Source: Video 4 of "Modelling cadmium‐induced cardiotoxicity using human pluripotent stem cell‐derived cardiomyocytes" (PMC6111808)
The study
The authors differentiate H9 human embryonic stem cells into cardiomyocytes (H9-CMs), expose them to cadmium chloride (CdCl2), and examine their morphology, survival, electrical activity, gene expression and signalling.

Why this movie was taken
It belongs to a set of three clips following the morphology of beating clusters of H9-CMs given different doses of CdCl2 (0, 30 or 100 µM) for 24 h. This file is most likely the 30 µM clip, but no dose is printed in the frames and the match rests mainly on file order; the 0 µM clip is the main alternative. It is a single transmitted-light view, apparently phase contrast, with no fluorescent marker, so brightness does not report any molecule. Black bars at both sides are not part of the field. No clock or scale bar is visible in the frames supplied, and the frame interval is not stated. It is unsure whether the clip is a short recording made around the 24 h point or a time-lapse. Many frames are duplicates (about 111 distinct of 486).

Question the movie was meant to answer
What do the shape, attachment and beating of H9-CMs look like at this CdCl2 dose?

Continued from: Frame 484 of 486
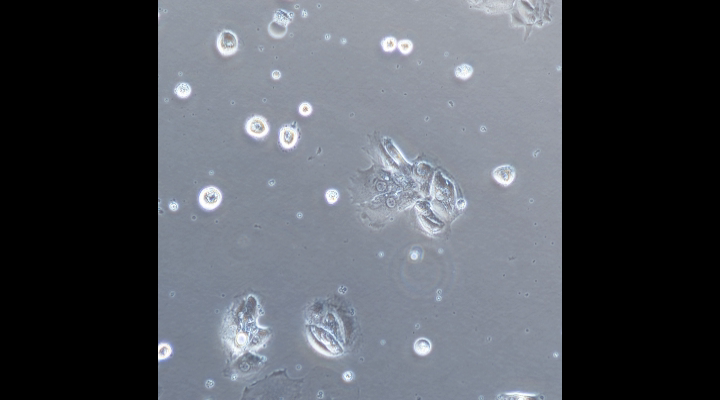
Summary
In cardiomyocyte islands generally, spontaneous depolarisation admits calcium, stored calcium is released, sarcomeres shorten, and calcium clearance lets them relax. The movie shows only the mechanical result. The central island contracts seven times, with onsets near frames 15, 84, 153, 226, 295, 362 and 431, a steady cycle of 69 frames (67-73). Each beat lasts about 32 frames from onset to release. It runs in order: the inner flat cytoplasm and the junction shorten first, pulling flat-cell nuclei inward and stretching the large thick cell; about 20-28 frames after onset the thick cell narrows by about 6%, pulling the tract straight; then the flat side and finally the thick cell let go. Ragged margins stay anchored, so adhesions bear each pull. The other islands beat on their own: the lobed island about every 83 frames, the compact one every 77, and two groups at the field's edge about every 81 and 58. At least five rounded or poorly spread single cells also make small repeated contractions, from every 37 frames to about 245. No island loses attachment.

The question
The movie shows clearly that the islands contain thick, refractile cells beside thin, spread ones, stay attached and beat repeatedly; rest at frames 63, 274 and 484 against contraction at 91, 158, 310 and 435 shows the reversible shape change. The dose is not printed, but clip order makes this most likely the untreated culture, so it answers what normal attachment and beating look like rather than what cadmium does. In the next clip of the series, presumably 30 µM, cells remain spread and attached but no rhythmic motion is detectable; in the last, presumably 100 µM, cells are rounded among debris and only drifting objects move. That contrast suggests cadmium stops beating before it removes attachment, but each dose is one field, and no field is shown before treatment. Rounded cells also occur in the freshly digested clip, so they are no sign of poisoning by themselves. The unknown frame interval prevents beats per minute.

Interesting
1. The lobed island leads the central one by about 11-15 frames at its second beat, then follows by about 5, 11, 26 and 43. This steady slippage shows independent pacemakers, and the certainty is high. In other work, beating intervals of isolated cells also vary widely [PMC8178324], and beating cells synchronise after forming contacts [PMC517946]. Following these islands until they touch would test whether they lock.

2. Within the central island the thick cell narrows last in all seven beats, after being stretched. The order is well supported; its cause is not. Slow conduction or slower force in the thick cell could explain it, and stretch may help trigger it. Calcium imaging with gap-junction block would separate these, and troponin staining would show whether the flat side holds myofibrils.

3. Rounded cells beat without spreading or visible contact, the fastest nearly twice as often as the central island. The pulses are small but repeat regularly. Contact and spreading are therefore not needed for automaticity, though they may set its rate. Calcium imaging of single cells before and after spreading, with and without cadmium, would test it.

